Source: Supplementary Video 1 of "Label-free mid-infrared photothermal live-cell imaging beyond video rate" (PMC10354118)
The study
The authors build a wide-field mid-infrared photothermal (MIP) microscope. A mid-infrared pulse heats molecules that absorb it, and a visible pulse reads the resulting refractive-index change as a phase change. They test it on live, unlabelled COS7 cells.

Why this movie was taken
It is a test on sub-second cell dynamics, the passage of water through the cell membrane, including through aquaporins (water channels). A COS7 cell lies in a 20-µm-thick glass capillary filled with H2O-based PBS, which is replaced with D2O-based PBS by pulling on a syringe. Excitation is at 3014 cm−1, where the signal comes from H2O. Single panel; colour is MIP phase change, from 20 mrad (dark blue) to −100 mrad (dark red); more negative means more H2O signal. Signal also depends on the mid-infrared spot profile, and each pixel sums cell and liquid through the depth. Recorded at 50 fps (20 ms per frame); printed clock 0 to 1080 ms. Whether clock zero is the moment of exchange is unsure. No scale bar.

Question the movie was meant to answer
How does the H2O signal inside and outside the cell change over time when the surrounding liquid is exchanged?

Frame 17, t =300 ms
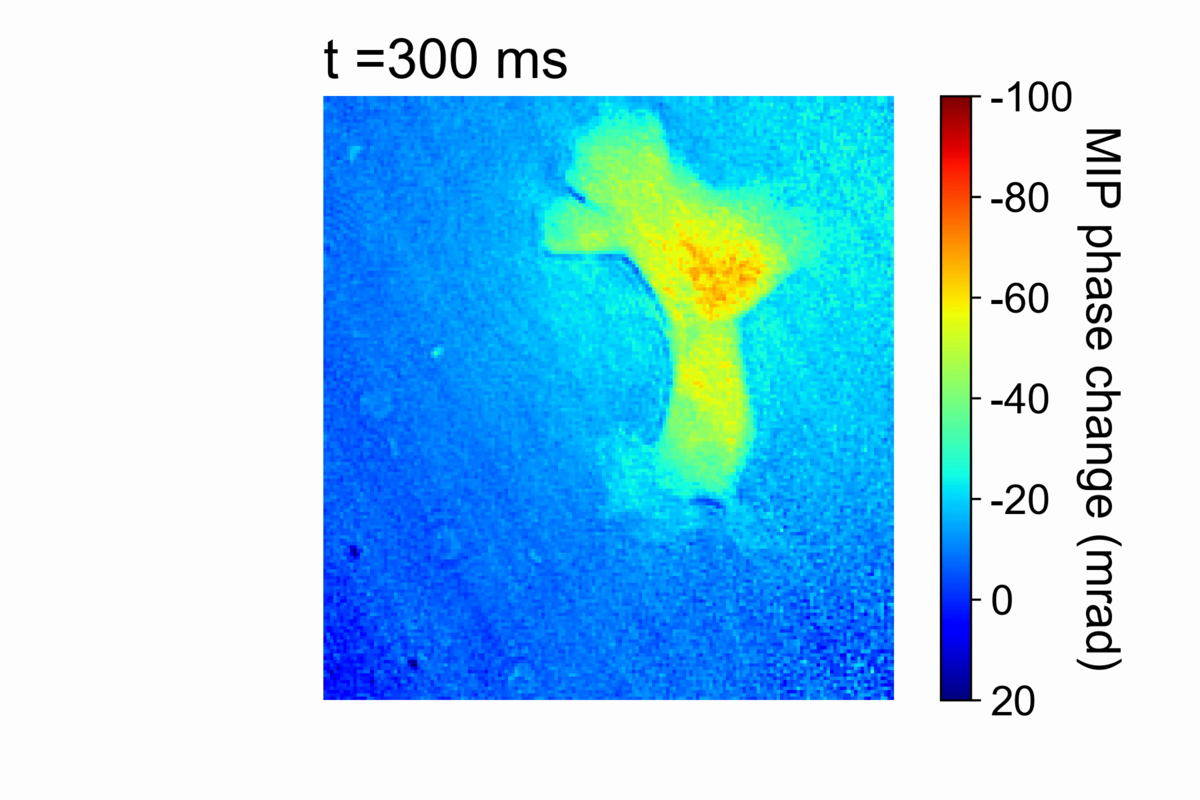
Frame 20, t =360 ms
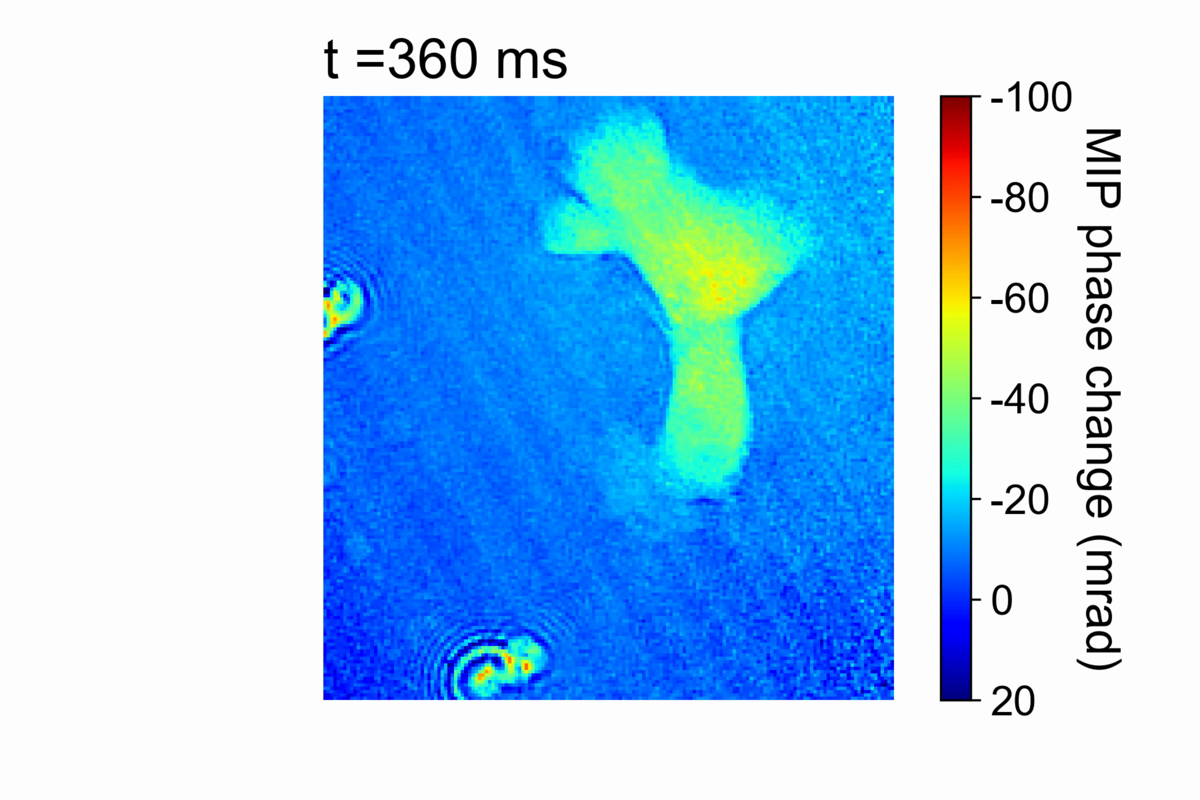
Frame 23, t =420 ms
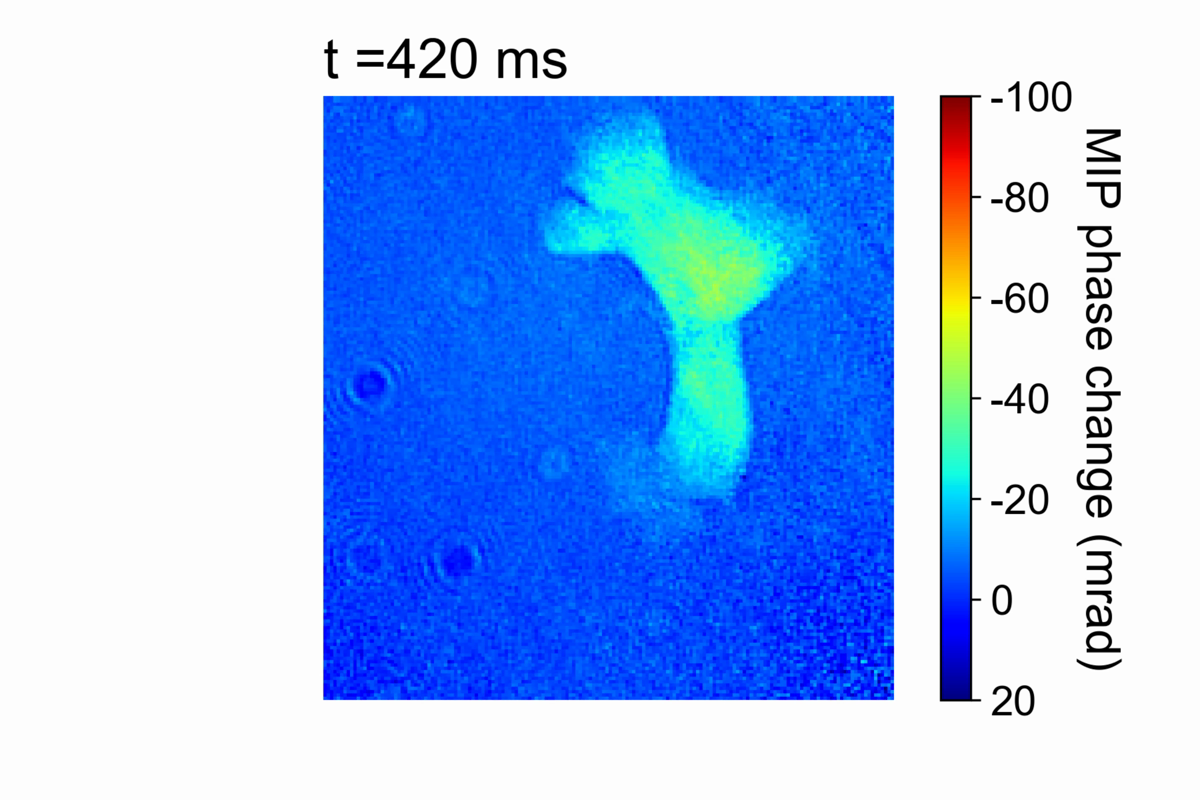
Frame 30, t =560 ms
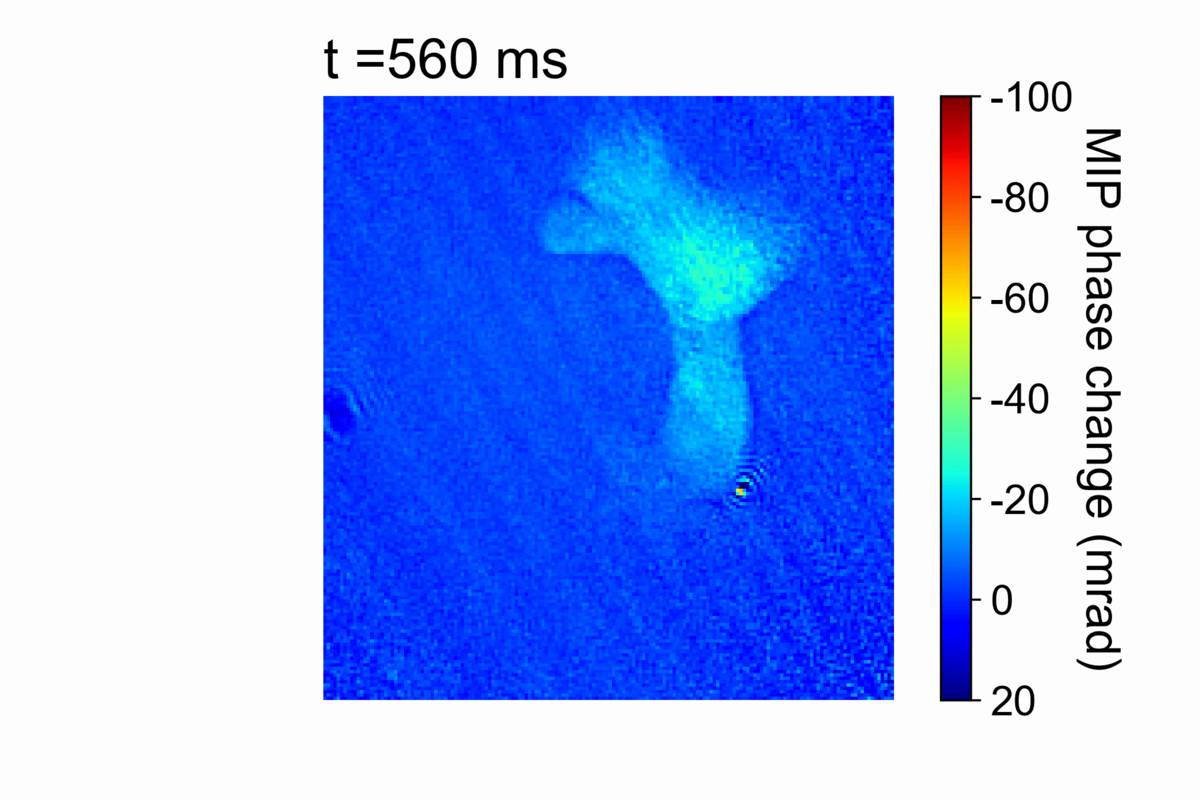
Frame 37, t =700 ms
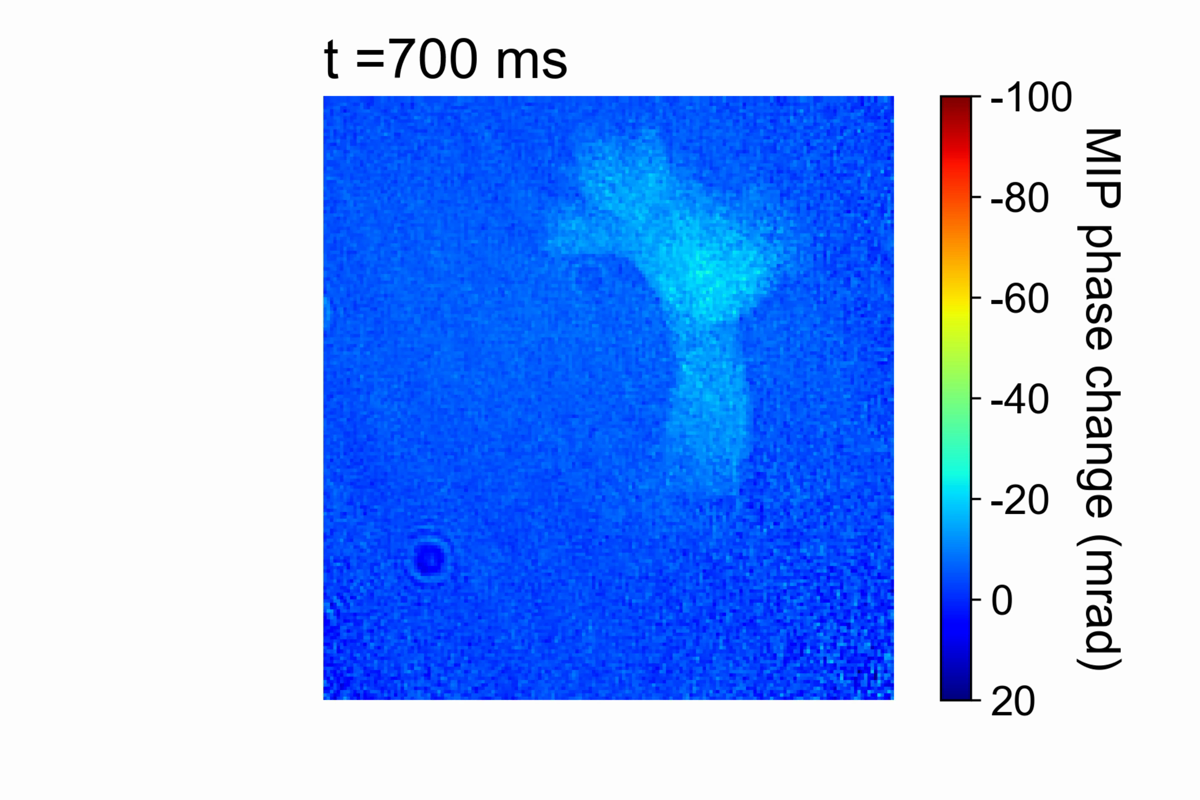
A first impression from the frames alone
A fixed boundary divides two domains that lose water at different rates. Frames: from 300 ms the signal steps down sharply across the neck, in the same place. At 440-460 ms the junction itself looks weaker than the limb below it. Measurements in the notes give about 345 ms above and 285 ms below, while the upper lobe is weaker than the limb yet slower. Inference: a single well-mixed water column with only a thickness step would be expected to make the weaker lobe exchange faster. Two touching cells, each with its own membrane and perhaps a different water permeability, could explain both the dip and the rates. A nucleus ending at the neck is another possibility.

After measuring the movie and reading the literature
Cell water-loss boundary matches a thickness step
In the one cell or cell group filmed, the thick middle loses its ordinary water about a fifth more slowly than the thinner limb when heavy water is washed in, and the change at the neck coincides with a drop in optical thickness, so it does not by itself show two cells, although two cells are not ruled out.

First, what is missing: no stain, dye-transfer test or second movie exists, so the cause is untested and everything rests on one cell or cell group.

When the bath is swapped for heavy water, the H2O signal shrinks to a silhouette with a waist between a bright core and a lower limb. The first reader saw a fixed boundary and two rates of water loss, and suggested two touching cells or a nucleus.

The boundary is real. The 300-400 ms signal falls from about 50 to 36 mrad over roughly 3 µm and recovers slightly in the limb, with no matching step before exchange. The limb decays faster in 9 of 9 background treatments, at 0.77-0.86 of the core's time, and the change is centred on the neck. Absolute times depend on the background.

The main argument for two cells, an upper lobe weaker than the limb but slower, fails. The lobe was already weak before exchange (54-61 against 78-87 mrad in the upper/middle limb), as expected off the infrared spot. Corrected, it keeps more signal at 300 ms and decays no more slowly than that limb; other fits give no robust order.

The paper supplies what the movie lacks. Its phase image steps down and dips at the same neck. Using heights read from it, decay time follows height across 29 axis positions (correlation 0.93-0.96) and within each side, and height beats a step at the neck in 3 of 3 backgrounds. The authors say thicker sites decay more slowly because pixels sum cell and liquid, and their corrected map is nearly uniform across the neck.

Several results go the other way. A step of about 15 ms survives after height and is weakly preferred. At matched signal share, core and limb agree only between 0.40 and 0.50. My explicit depth-mix correction barely closes the gap; the paper's own equation leaves 410 against 366 ms. Among diffusion models, two sealed compartments with separate permeabilities fit better than one continuous cell (11.8 against 19.5 ms), though with permeabilities of 16 and 12.5, the limb being the lower, and without explaining the trends inside each side.

So thickness is seen to track the rates; whether through liquid above the cell, membrane per volume or both is inferred. Two cells stay at about 20%. The nearest opened paper is the source itself, and little beyond the small residual step is new.

Verdict: a real but ordinary step, mostly accounted for by thickness.

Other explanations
1. Two touching cells with separate membranes. For: transition of about 3 µm; rounded core edge and grey seam in phase; sealed model with two permeabilities fits best of the diffusion models tried, 11.8 ms rms, with one extra parameter; residual step after height. Against: the lobe paradox that motivated it is absent; separate well-mixed cells would be uniform, but decay tracks height within each side; a sealed neck with ONE permeability fits worst (30.8 ms; also); the fitted permeabilities (16 core, 12.5 limb, model units µm/s) differ little and make the faster limb the less permeable side, so geometry, not permeability, would drive the rates. No stain. About 0.22.
2. A nucleus or rounded body ending at the neck. For: bright round core in phase. Against: phase cannot separate height from refractive index; no stain. As an independent cause about 0.07.
3. Display, noise or beam artefact. Against: no matching step before exchange, bootstrap. Edge fringes may add to the dip. About 0.03.

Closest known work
PMC10354118 (opened; the source): same cell and data, states the thickness dependence and plots the decay map. Left over: the neck as a boundary, the small residual step after height, and the check that the lobe is not anomalous. PMC6298983 (passages read): CARS imaging of H2O-to-D2O replacement, HeLa S3 exchange times 100.7 ms without and 43.1 ms with AQP4, reported from Ibata et al. (not opened); same principle, but compares cell types, not regions in one field. PMC13722699 (search abstract only): three-dimensional mid-infrared photothermal imaging, different question.

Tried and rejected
Free-offset single exponentials: decay time trades off with the floor, shifting values by over 100 ms. A mixed near/far background switched at row 215 can create a false jump; replaced by one background throughout. Matched-share comparison: mixed, mostly against a single curve, and its proxy is not independent. Step against straight line in position favours a step, but height beats the step. Diffusion models with hand-read geometry: open neck too smooth, sealed one-permeability too steep, sealed two-permeability best; letting permeability differ in an open neck did not help (19.5 ms). These models ignore any remaining liquid signal, so they do not decide. First region fits failed from an indexing error and were redone. Figures were seen early, before the pixel fits, so the order was not blind.

